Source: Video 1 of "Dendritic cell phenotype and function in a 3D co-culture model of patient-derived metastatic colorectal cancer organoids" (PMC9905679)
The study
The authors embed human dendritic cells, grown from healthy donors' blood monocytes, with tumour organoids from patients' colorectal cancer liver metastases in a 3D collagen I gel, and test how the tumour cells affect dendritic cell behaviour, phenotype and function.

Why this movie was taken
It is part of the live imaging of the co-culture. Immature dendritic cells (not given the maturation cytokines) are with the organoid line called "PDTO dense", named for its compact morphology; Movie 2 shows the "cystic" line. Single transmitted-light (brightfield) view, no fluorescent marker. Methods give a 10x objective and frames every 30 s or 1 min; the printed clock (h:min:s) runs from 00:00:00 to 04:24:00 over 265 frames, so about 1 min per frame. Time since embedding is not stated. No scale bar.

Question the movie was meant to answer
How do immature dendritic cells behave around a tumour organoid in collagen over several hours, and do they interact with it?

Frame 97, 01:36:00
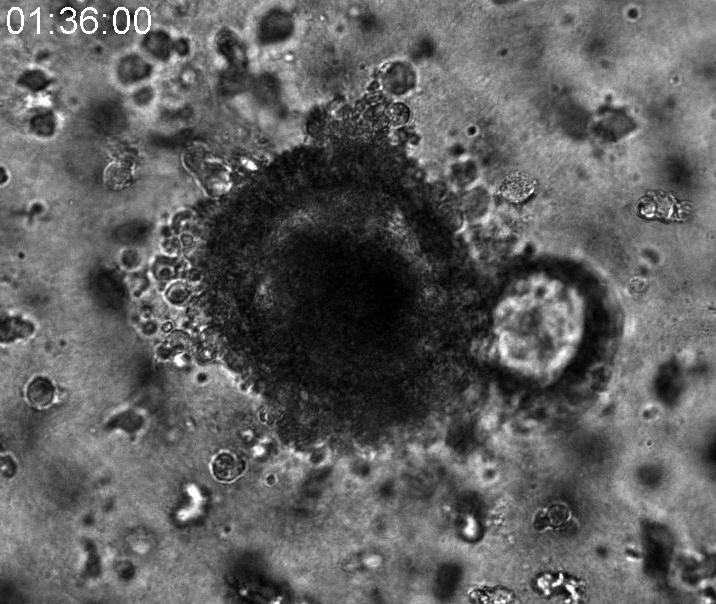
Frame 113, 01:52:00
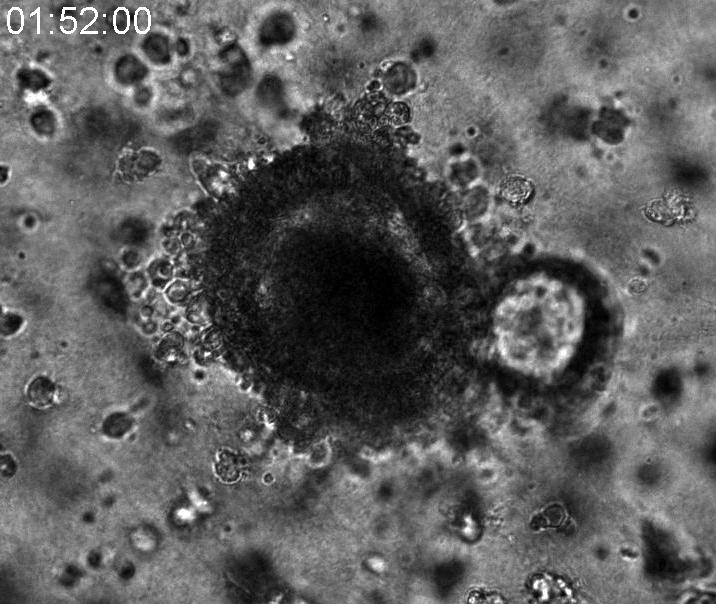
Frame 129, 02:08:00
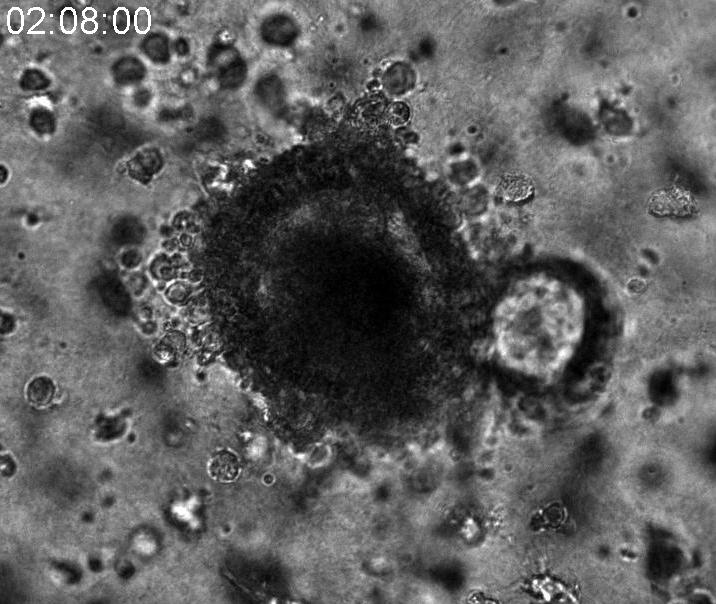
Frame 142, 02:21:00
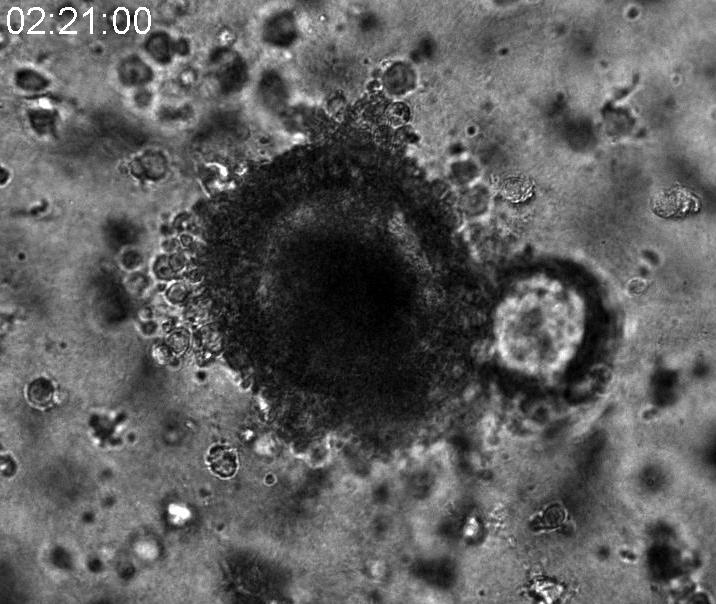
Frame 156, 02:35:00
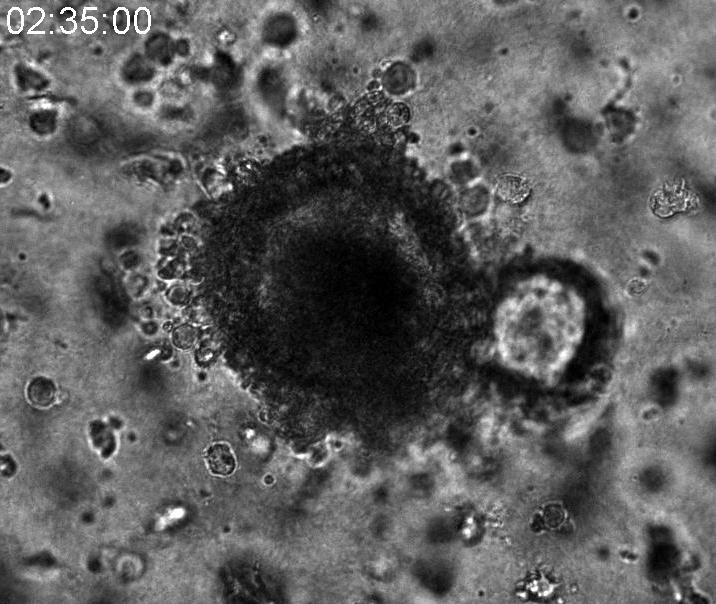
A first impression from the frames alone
The cell loses its frilled surface before it makes its lasting move to the tumour margin. Seen: the cell is frilled nearly all round early on, still ruffled at 105-113 min, and a smoother, darker body by 120-135 min. It then stretches into a spindle at about 150 min, a wedge at the margin by 184 min, and has no separate outline from about 256 min. The isolated cell beyond the lumen stays ruffled and hardly travels. Established: in other work on immature dendritic cells, macropinocytosis and fast locomotion compete for myosin II and actin machinery. Inference: this may be one cell switching from fluid sampling to migration, beside a neighbour that does not switch. The order matters because contact with the margin (first apparent at about 145-151 min) follows the loss of frills, so touch did not trigger it. It is one cell, of inferred identity, and a depth change can also smooth an outline.

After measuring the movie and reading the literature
Frill loss overlaps movement in one immune cell
One frilly immune cell beside a tumour organoid gradually smooths, steps towards it and stretches onto its edge; the smoothing is half done before the step and complete only after it, so the film cannot show that losing frills started the move.

Immature dendritic cells sample fluid with membrane ruffles and also crawl. The first reader proposed that one cell here stops ruffling and only then moves to the tumour. The tests that would decide this (uptake, depth, tumour-free gel, labelled identity) cannot be run on this film, and the lag test that could be run did not support it.

What is seen, in one cell: it is textured all round for an hour, gathers its frills to one side (frames 64-98), is textured over most of its surface again (104-116), then becomes a smooth dark body (120-142), a spindle (146-165) and a wedge at the margin. Smoothness precedes spindle and visible contact, 1 of 1.

The order relative to movement is mixed. The texture index has lost half of its total fall by frame 95, before the approach is 10% done at 103; that favours the first reader. But 90% of the fall comes only at frame 120, after half of the approach (115). The fastest translation, 0.75 um/min at 105-113, happens while the outline is still broken up, and the step up to frames 113-118 (about 12 um) exceeds the later one (about 8.5 um) at every threshold.

Across seven tracked cells, texture loss leading speed passes a shift test in one, a cell that does not move, so a false positive; it passes in none of the other six. Speed leading passes in four, which is weak for the same reason. Against my reading, the target is faster in its smoother half, and five of seven cells show a weak negative correlation with texture 20 min ahead. In Video 2, none of three cells smooths and then travels to tumour: one crosses about 61 um while irregular and ruffled, and one turns smooth and stays. The supposedly static neighbour travels 20 um.

Depth is a live rival: the interior darkens exactly as the cell steps, and another cell shows focus alone changing texture. A sharp rear knob argues that depth is not everything.

The paper already uses this cell: Fig. 2A arrows it at 2h to 4h15 as an iDC migrating to the border, starting after the frilled phase. Fig. 3 plots fixed-section distances only; supplementary images could not be opened. Alternating slow sampling and fast movement is known in mouse immature DCs (PMC4491822), and round, ruffled or elongated human iDCs in collagen and spheroids are known (PMC5936769).

Left as new is one cell's timing, with smoothing and movement overlapping. A switch from sampling to migration is possible but not supported.

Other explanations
1) Switch from sampling to migration, frill loss leading: about 20%. FOR: the 50% texture fall at frame 95 against 10% approach at 103; faster in the smoother half; slow/fast alternation in mouse immature DCs. AGAINST: visible re-texturing at 104-116 during the fastest step; little approach in the partly smooth phase; lag test not passed (p 0.26); no other moving cell passes it. Uptake untested.

2) Depth change making the cell look smooth and dark: about 19% as the main cause, and it may contribute to any reading. FOR: the interior darkens from about -1 to -15 at frames 105-111, during the step; another cell goes from dark and smooth to textured as it enters focus. AGAINST: the rear knob looks sharp beside the smooth body; a sharply outlined still cell has a similar index (0.65) and darkness (-24), while the out-of-focus mover has 0.40. Untested without a z-stack.

3) Two overlapping cells exchanged: about 3%. A dark cell passes above at frames 60-115 but stays separate.

Touch as trigger: visible contact starts at about 143-151, after smoothing (1 of 1), and is with another margin cell, not plainly tumour. Thin processes and soluble cues are not excluded.

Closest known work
Nearest: PMC4491822 (opened in passages): immature mouse DCs in microchannels alternate slow and fast phases; slow phases go with front myosin IIA and better macropinocytosis. Same: intermittent movement. Differs: mouse, channels, labelled uptake, no tumour. 
PMC5936769 (opened in passages): human monocyte-derived iDCs are round in fibrillar collagen I and elongated with protrusions in gelled collagen, infiltrate tumour spheroids, and show large ruffles and blebs by SEM on fibrillar collagen. Same: cell type, shapes, tumour infiltration. Differs: no live ruffle timing in passages read.
PMC10212538 (opened in passages): review of the "eat vs walk" actin choice.
PMC9581539 (opened in passages): iDC macropinocytosis and migration in collagen, no ruffle timing in passages read.
PMC9905679 (source): reports this cell's migration, not its frills.
Left as new: only a one-cell, label-free timing of smoothing, step and spindle docking at a tumour organoid.

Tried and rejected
Two segmentations failed (no target found; merged with a passing dark cell) and were replaced by a keyed tracker with checked outlines. Tracking the frilled cell near (517,188) failed; it was only viewed: it stays put and looks smoother late on. My first wording, that the cell "moves first, then smooths", was dropped after a check showed half of the texture fall before the approach. The texture index is not a pure ruffle score: it is low for the ruffled Video 2 mover (0.52) and an out-of-focus cell (0.40), and its lag test gives a false positive in a still cell. Comparison masks partly touch their search circles, so those speeds are approximate. The p values are not corrected for seven cells and two directions.

